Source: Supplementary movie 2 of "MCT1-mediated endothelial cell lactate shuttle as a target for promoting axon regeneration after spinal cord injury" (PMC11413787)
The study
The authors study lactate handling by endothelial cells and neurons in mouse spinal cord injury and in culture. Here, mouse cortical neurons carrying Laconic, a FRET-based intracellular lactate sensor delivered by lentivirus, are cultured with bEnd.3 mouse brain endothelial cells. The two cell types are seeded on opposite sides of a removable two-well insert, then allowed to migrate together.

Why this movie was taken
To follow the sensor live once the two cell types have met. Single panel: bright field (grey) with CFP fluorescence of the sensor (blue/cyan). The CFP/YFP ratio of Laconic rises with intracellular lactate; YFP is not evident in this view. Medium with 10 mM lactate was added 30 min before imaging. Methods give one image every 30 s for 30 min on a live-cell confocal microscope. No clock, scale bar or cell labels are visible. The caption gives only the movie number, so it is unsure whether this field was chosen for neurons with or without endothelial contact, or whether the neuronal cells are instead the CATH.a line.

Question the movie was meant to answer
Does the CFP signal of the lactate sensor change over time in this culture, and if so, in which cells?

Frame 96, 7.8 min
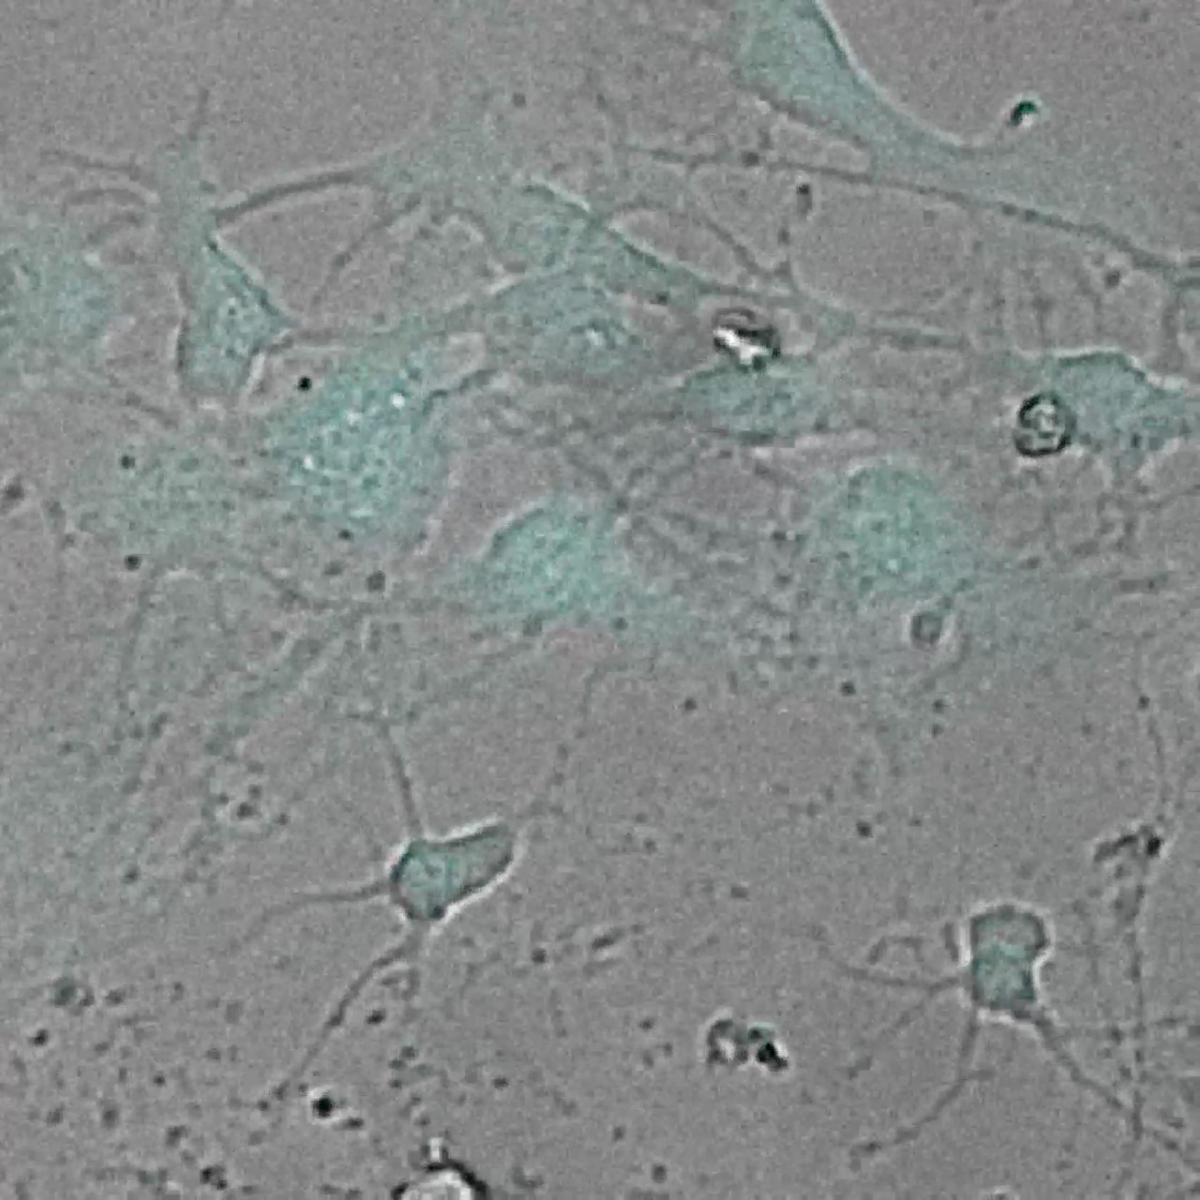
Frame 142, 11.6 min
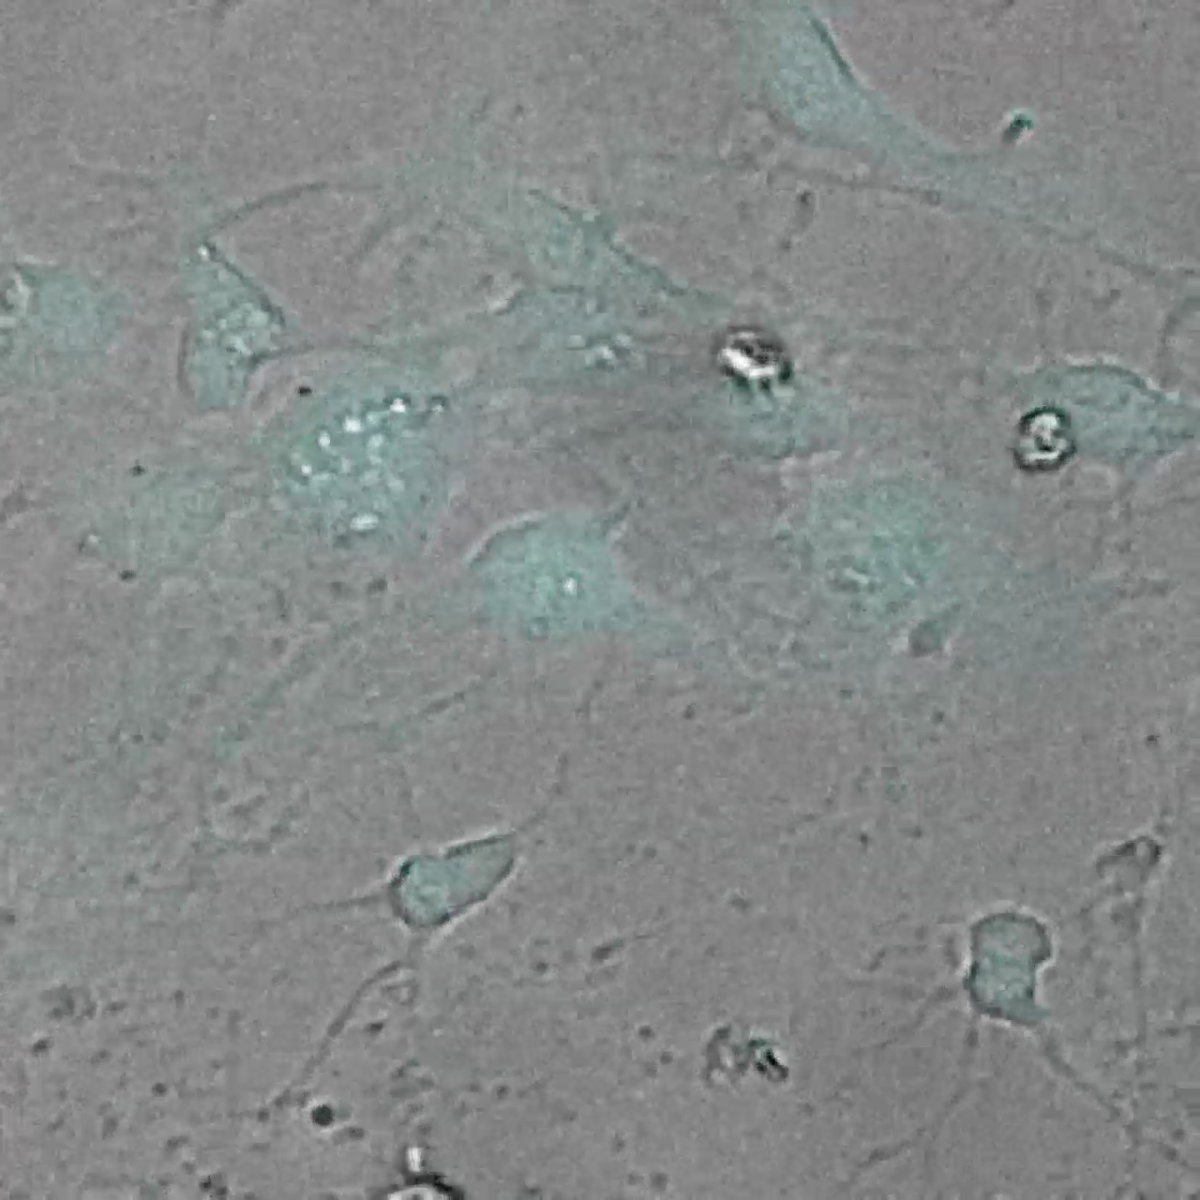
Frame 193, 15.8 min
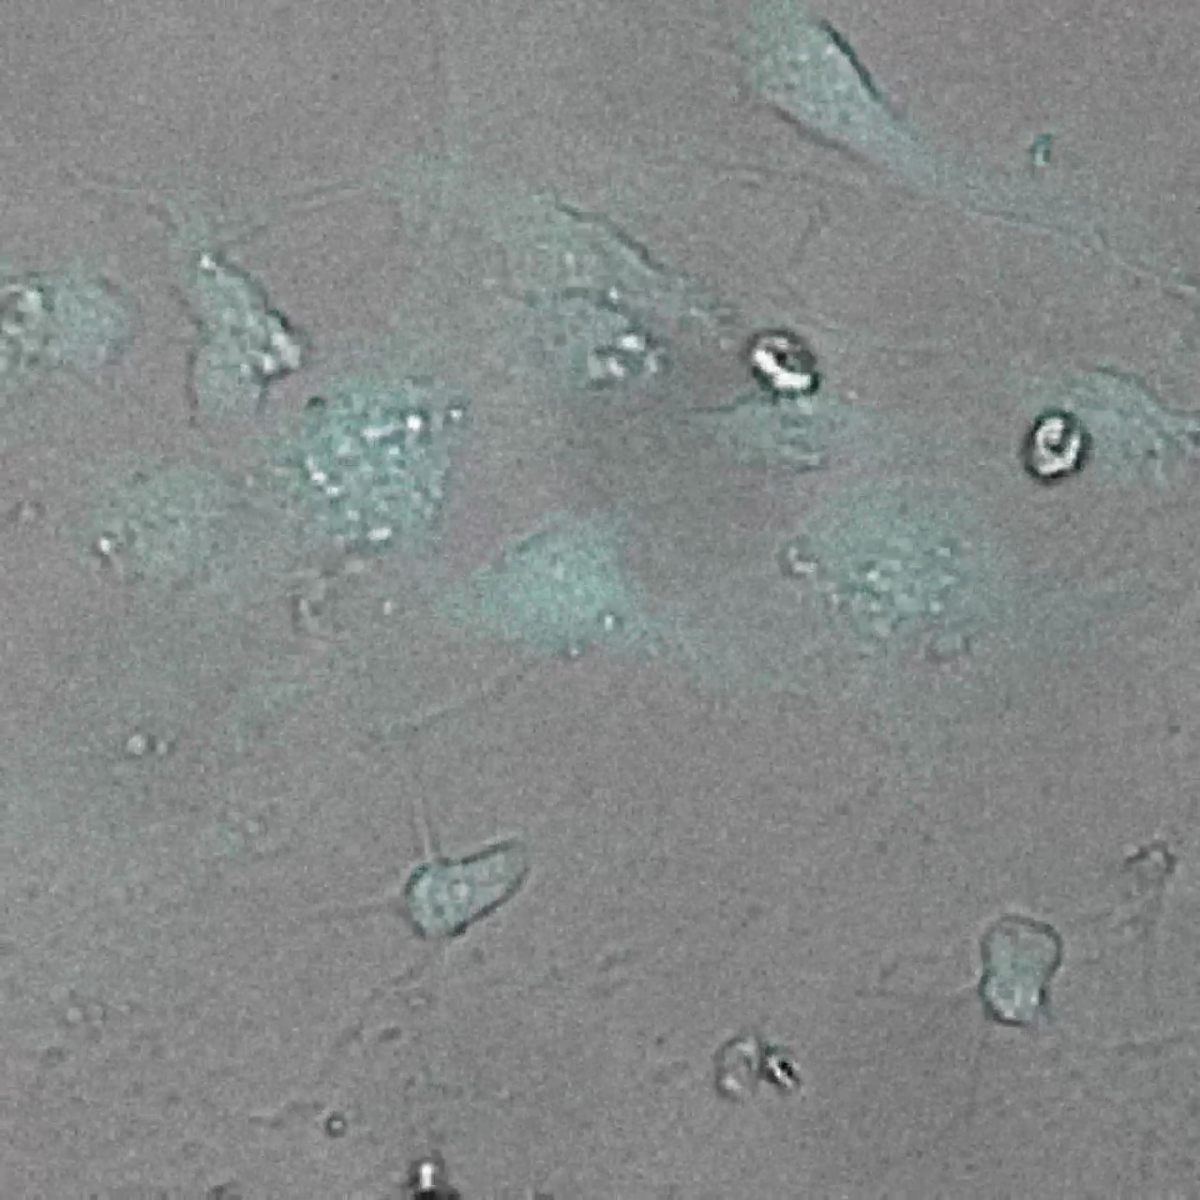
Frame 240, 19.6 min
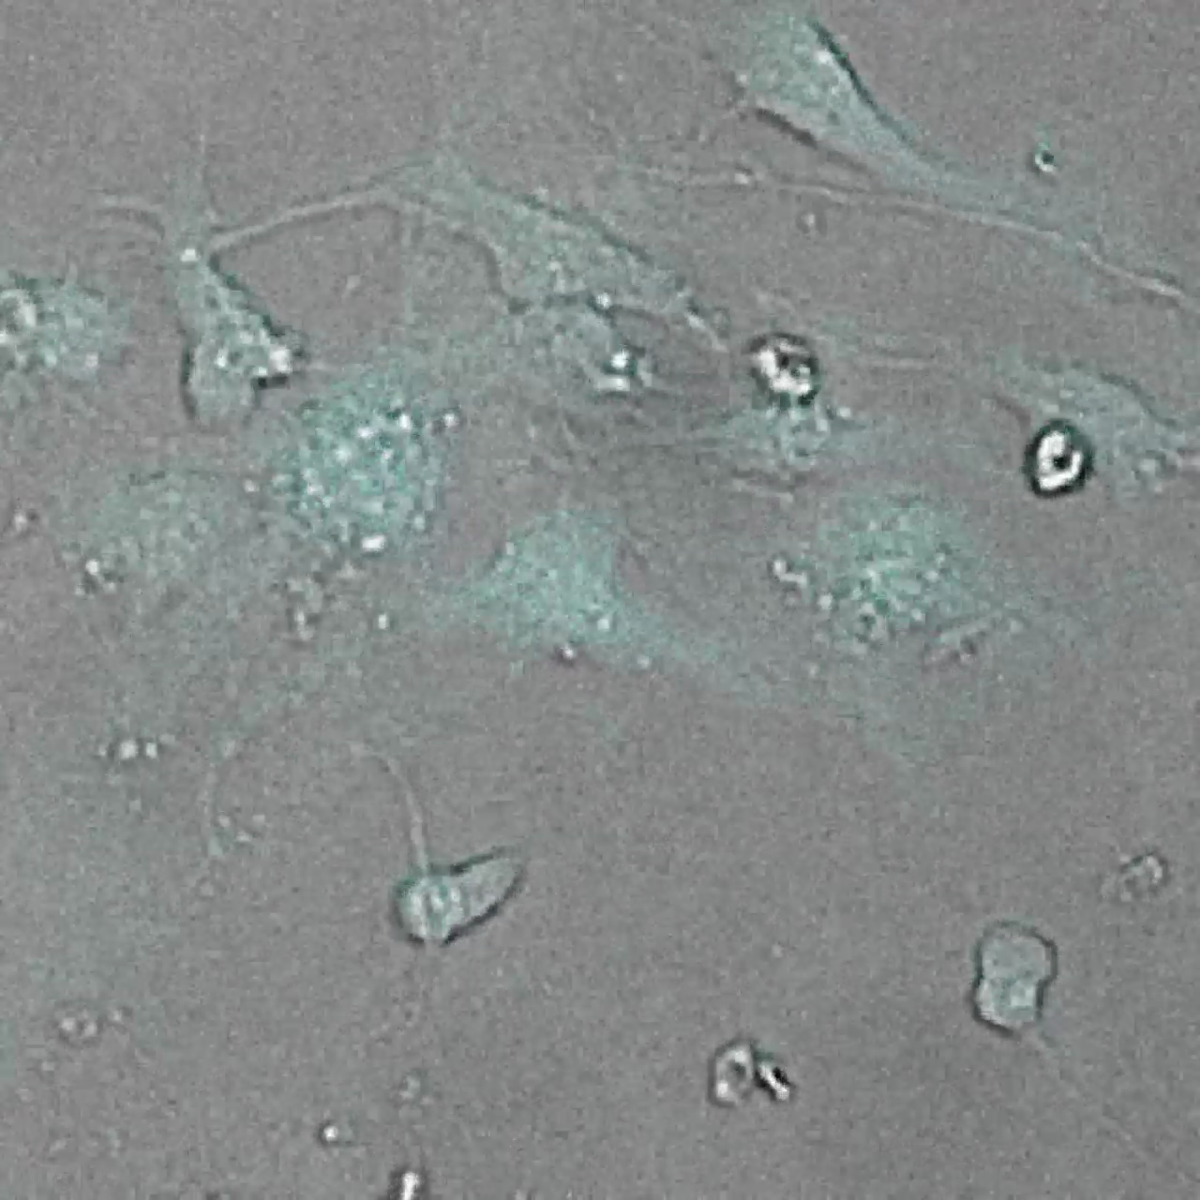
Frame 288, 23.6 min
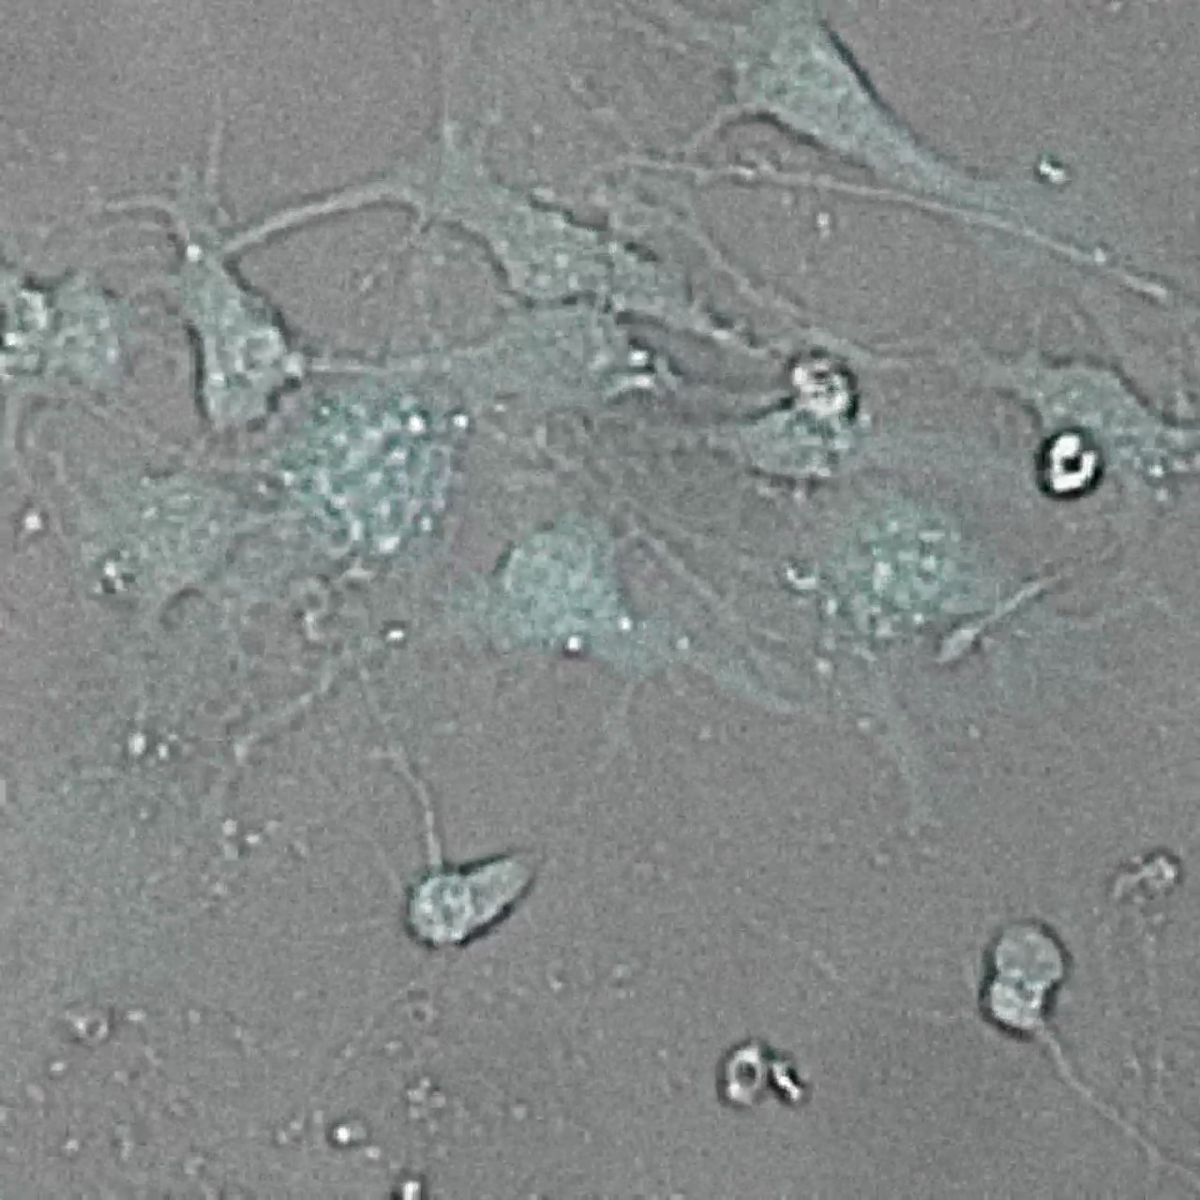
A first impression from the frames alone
A small spread cell and the rounded body on it move together through an otherwise nearly stationary culture. Seen: against the fixed speck above them, the rounded body keeps its place until about 8 min, then moves toward the right-hand spread cell. By about 24 min it has gone very roughly half a neuronal soma length, after which it mostly stops. The small spread cell beneath shifts the same way and changes from a pointed triangle to a granular band, closing on the granular spread cell. The neuron-like somata, the other rounded cell and the speck show only the common stage drift. The notes recorded only a slight shift. Inference: this may be local migration or contraction of the small cell carrying its passenger, or a pull along the beaded strand that links the body to the upper spread cell. If real, it is the clearest whole-cell displacement in the field.

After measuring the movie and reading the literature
One small cell shifts; its passenger follows later
In one movie of cultured nerve cells, one small flat cell out of eleven tracked shifts about 7 micrometres in 24 minutes and a rounded body on its edge shifts a similar distance later; slow crawling is the likeliest reason, but a steadily drifting focus has not been ruled out.

What cannot be settled comes first: there is no z-stack, locked focus or cell label, so whether this is crawling, and whether the cell carries the body, is untested.

What is seen is one cell out of eleven that could be tracked. After registration on two somata and debris, its fluorescence shifts about 59 px to the right by 23 min, while the other ten shift at most 28 px in that direction. Its front and rear edges both advance. The rounded body on its upper edge ends about 50 px to the right, beside a speck that stays within about 5 px; dark pixels alone give the same. With the bar in Fig S1G these are about 7 and 6.5 um.

They do not move together. The cell passes half its shift near 9 min and the body near 19.5 min. In the body's fastest two minutes it moves about 27 px while a granule on the cell moves 1-7 px, which speaks against rigid carriage. The other rounded body, said to be still, shifts about 20 px.

Focus is the serious rival. It sweeps steadily, turning dark somata bright, and the cell's shift correlates 0.95-0.98 with it. The upper and right cells also track it (0.84, 0.66). The body's step occurs as the neighbouring speck inverts contrast and as the second body shifts about 15 px the same way. Against focus as sole cause, the detrended correlations are weak and inconsistent (0.54, -0.01, -0.27), and ten cells pass through the same sweep with under half the shift. The triangle-to-band change cannot be separated from focus. I put slow translocation of this one cell at about 55% and focus as main cause at about 35%. The strand lies on the wrong side for a rightward pull (inference).

The paper captions this field as neurons alone, the no-contact control, and plots only CFP; the passages and figures read do not mention the shift. Movie 1, the only other one, shows no comparable shift (0 of 1) but has no such passenger.

About 17 um/h is within published ranges for cultured neurons and endothelium. The nearest report has stationary astrocytes gathering dead cells; only the order, cell first and body later, would be left as new, from one event. That is of low interest.

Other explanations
1. Focus sweep through a tilted cell and a tall, lens-like body, ~35% as main cause, probable contributor in any case. FOR: trend correlation 0.95-0.98; speck inversion and body B shift coincide with body A's step. AGAINST: ten other cells shift 28 px or less; detrended correlations weak.
2. Body A moves or rolls independently on the cell, ~7%. FOR: late stepwise motion relative to the cell's granule; its internal bright pattern changes. AGAINST: focus also changes that pattern; it stays near the cell's upper edge.
3. Pull by the beaded strand from the upper spread cell, ~3%. The strand lies on the upper-left side, so a pull would act against the rightward shift (inference); not tracked.
4. Stage drift alone: rejected after registration; nearby speck within ~5 px.

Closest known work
Nearest: PMC3312890 (opened, passages): astrocytes that did not migrate gathered dead cells toward their bodies with processes, in mouse neural culture. Same: rounded body displaced in contact with a spread cell. Differs: here the spread cell shifts first; types unknown; no engulfment shown; 30 min. Left as new: only the order, cell first and body later, in one event.
PMC2440755 (opened): cortical neurons step, mean 47-53 um/h, slow class 6-26 um/h. Same: speed range. Differs: fibre-guided young neurons.
PMC6779758 (opened): HUVEC average 14-23 um/h. Same: speed range. Differs: this field is captioned neurons alone.
PMC3522601 (opened): Schwann cell soma translocation; other cell type.

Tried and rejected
My first argument that focus changes smoothly during the body's step: withdrawn, because the nearby speck inverts contrast at ~18 min and body B shifts too. Carriage in step: rejected. Chained template tracks accumulated error, replaced by centroids and direct matches. CFP centroid after ~26 min rejected: the window escaped to a neighbour. Energy edges of body A after 22 min contaminated. Upper spread cell excluded for poor matching. Lag correlation not discriminating, both traces rise.

